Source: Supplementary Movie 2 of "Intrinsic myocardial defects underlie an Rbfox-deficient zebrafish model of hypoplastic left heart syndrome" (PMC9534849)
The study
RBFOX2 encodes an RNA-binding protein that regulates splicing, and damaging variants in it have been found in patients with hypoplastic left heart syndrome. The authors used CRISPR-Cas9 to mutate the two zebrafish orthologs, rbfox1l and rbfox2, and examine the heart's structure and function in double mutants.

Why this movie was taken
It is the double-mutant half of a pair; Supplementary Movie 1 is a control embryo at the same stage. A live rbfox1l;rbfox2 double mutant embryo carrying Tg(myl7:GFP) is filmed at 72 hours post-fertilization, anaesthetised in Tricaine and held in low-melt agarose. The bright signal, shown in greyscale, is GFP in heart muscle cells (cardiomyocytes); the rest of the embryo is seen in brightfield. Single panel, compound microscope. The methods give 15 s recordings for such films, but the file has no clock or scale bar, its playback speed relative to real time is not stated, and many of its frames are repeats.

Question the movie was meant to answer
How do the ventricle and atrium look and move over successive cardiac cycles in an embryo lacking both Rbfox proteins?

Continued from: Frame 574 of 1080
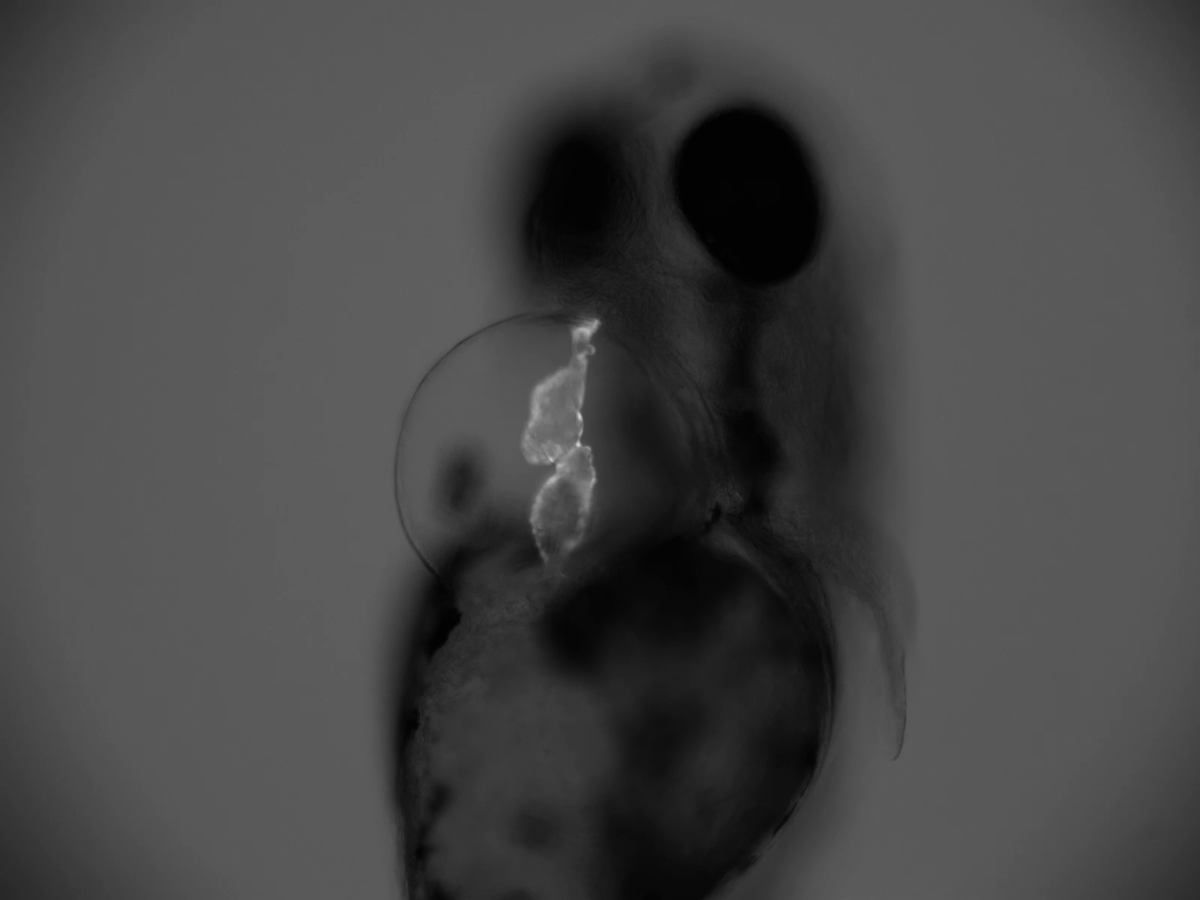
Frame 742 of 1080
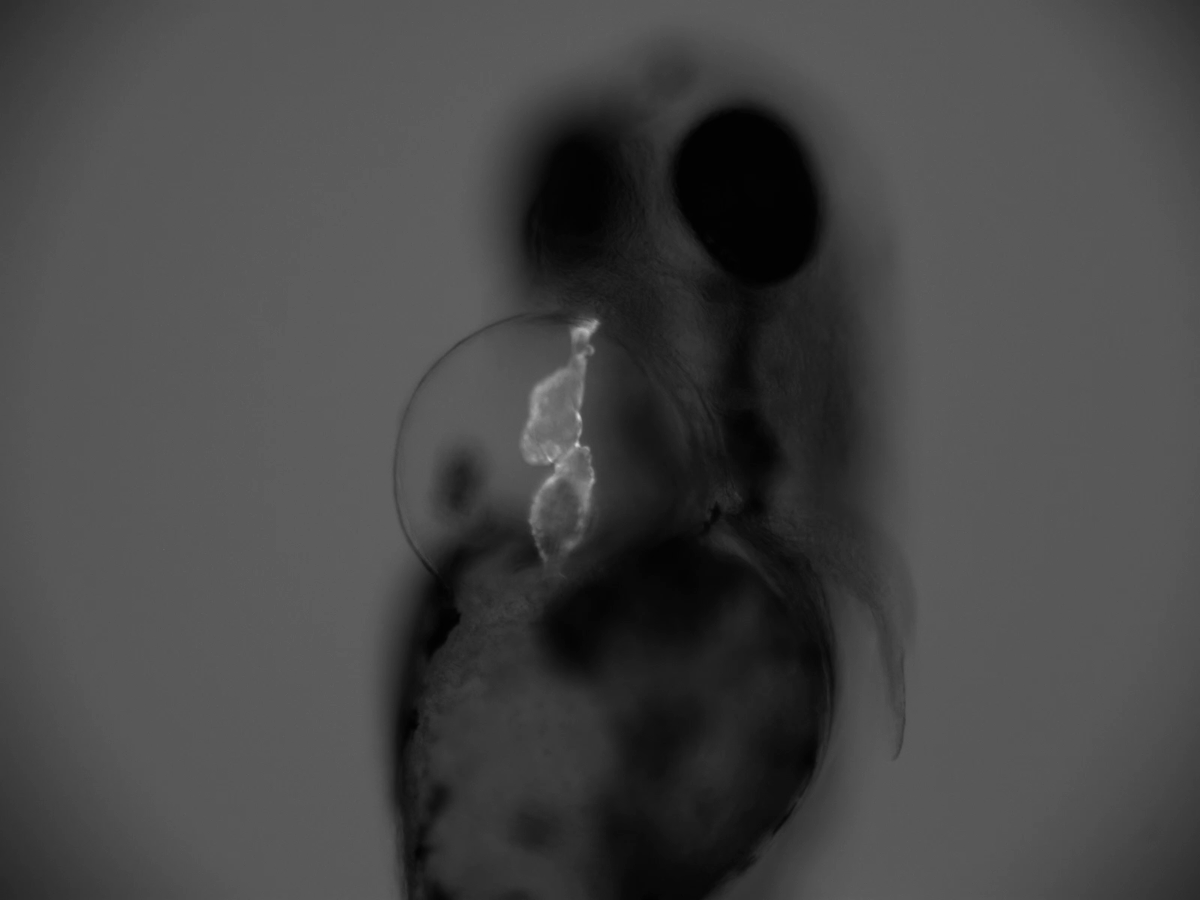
The mutant heart shows no lasting change over roughly four more cycles. The myl7:GFP-positive atrium still shifts and rounds only slightly before returning, while the ventricle, waist and outflow end keep the same shapes. The ventricle again shows no resolvable shortening in the cycle examined. If atrial beats were being conducted only now and then, an occasional ventricular beat might have appeared by now. Its absence from every cycle examined leans toward a constant fault, either very weak contraction or complete conduction failure, though not every beat was sampled and motion along the viewing axis would be missed.

Both chambers are outlined by bright myl7:GFP, so cardiomyocytes are present in the ventricular wall and its stillness is unlikely to come simply from a lack of muscle. The ventricle's interior looks brighter and more even than the atrium's, but this does not show a thicker, more muscular wall: the ventricle hangs in clear pericardial fluid and the atrium against darker yolk, so transmitted light accounts for much of the difference.

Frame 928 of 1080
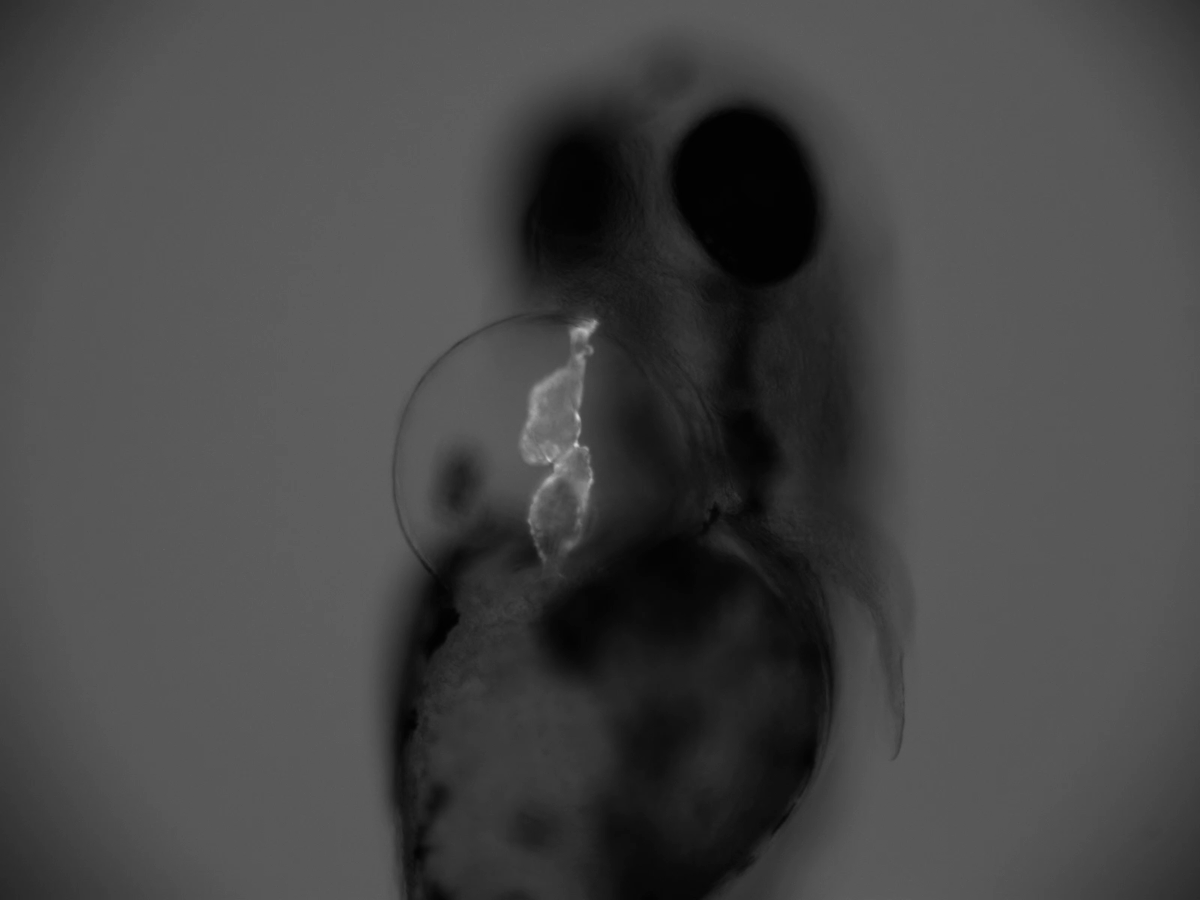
The mutant heart ends another four to five cycles in the same state, with a regular but very weak atrial movement and no resolvable ventricular beat. Over the interval the myl7:GFP-positive atrium again shifts and rounds only marginally before returning. The ventricle keeps its angular outline. The waist at the presumed atrioventricular canal is tugged slightly along with the atrium but neither widens nor closes visibly, so there is no sign of a bolus distending the ventricle. Forward flow is therefore probably very low, although blood cells cannot be resolved here to confirm it.

In other zebrafish hearts, reversing flow through the canal switches on klf2a in its endocardial cells, and valve formation depends on it (PMC2773122). Poor pumping could thus impair valve formation as a secondary effect, but myl7:GFP marks only muscle, so this remains a guess.

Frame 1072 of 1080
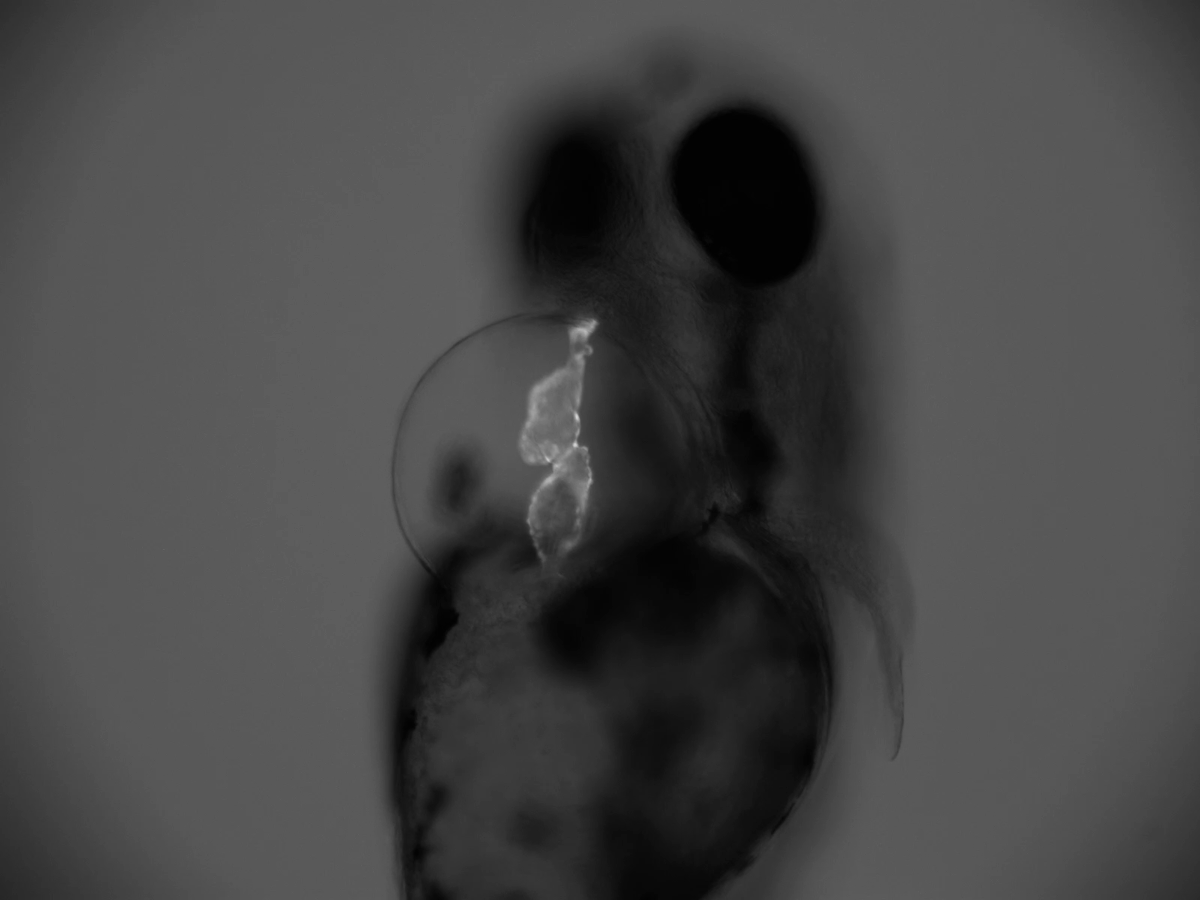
The mutant heart finishes the recording as it began, with both chambers present but almost no visible pumping. Over roughly the last three to four cycles, the myl7:GFP-positive atrium makes only its marginal shift and rounding. The ventricle neither shortens nor fills measurably, and the waist stays tight. The heart now sits very slightly further toward the bulging side than at the start, but the eye and the pericardial edge have moved with it, so the embryo has drifted slowly in its mount. The atrial swing is a separate movement that repeats every cycle without the upper ventricle or the pericardium sharing it.

Across the movie, the persistent rhythm without effective wall motion best fits weak contraction by differentiated cardiomyocytes, perhaps from missplicing of sarcomere or calcium-handling transcripts. A conduction block could still explain the quiet ventricle. The small chambers, incomplete looping and swollen pericardium could be partly secondary to poor flow; calcium imaging and sarcomere staining would help separate these causes.

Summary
The atrium normally fills with venous blood and contracts, and the ventricle then ejects it. In this double mutant, myl7:GFP-positive cardiomyocytes built both chambers, but the heart is small, nearly straight and narrow-waisted inside a swollen pericardium, from frame 1 to 1072. The atrium shifts and rounds slightly about every 43 frames throughout, roughly 25 cycles, with no recovery or failure. If the file spans 15 s, that is about 1.7 cycles per second, although repeated frames leave only about three distinct images per cycle, so the rate could be aliased. The control heart, in a film of the same structure, makes about 26 cycles, so the rhythm is probably near normal. Placing all 83 distinct images in order within the cycle shows the same brief atrial swing in every beat. Both atrial walls move together by about 4% of the chamber's width, and the width itself changes by only 1 to 2%. The ventricle's width stays constant to within about 1%; only its end beside the waist moves, in step with the atrium, which looks like passive tugging. Weak contraction, probably from missplicing, fits best, but conduction failure remains possible for the ventricle.

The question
Largely answered for wall motion. Without both Rbfox proteins, the ventricle is small and irregular and the atrium narrow and angular; they lie almost end to end, joined by a tight waist (frames 1, 742 and 1072). The atrium makes small, regular movements (frames 16 to 31 and 235, and the periodic kymograph bands). The ventricle neither shortens nor fills measurably, so pumping is probably very poor. In the control movie the ventricle is compact and looped against the atrium in a slim pericardium, and it visibly shortens and refills in every cycle, its long dimension falling by roughly a quarter or more. The movie gives no blood flow, calcium signal or calibrated timing, and it misses motion along the viewing axis. Chamber size is uncertain too: the mutant's eye is also smaller than the control's in the file, so the embryo may be small overall or the magnification may differ. One embryo per genotype cannot establish how far these features depend on genotype, or separate primary defects from effects of poor flow.

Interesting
1. Rhythm outlasts effective pumping. Pacemaker activity may persist while contraction fails (moderately sure). Kymograph bands vary in strength over about four cycles; this comes from catching different phases of one constant swing, not from beat-to-beat variation (confident). High-speed imaging with a cardiomyocyte calcium or voltage reporter would show whether excitation reaches the ventricle.

2. The heart appears stretched between the yolk and outflow end across the swollen pericardium. Swelling may straighten it, or looping may have failed first (shape: confident; cause: unsure). Imaging at 30 to 48 hpf, before swelling, or draining the fluid, and comparison with a non-contractile tnnt2a morphant would separate these.

3. The GFP-positive atrial wall looks jagged and beaded. Cardiomyocytes may be rounded or poorly joined, or weak filling may simply leave the wall slack (low confidence, as widefield blur limits detail). Confocal imaging with α-actinin and a junction marker such as ZO-1 or N-cadherin would test this; mosaic transplants of mutant cells into wild-type hearts would show whether the defect is cell-autonomous.

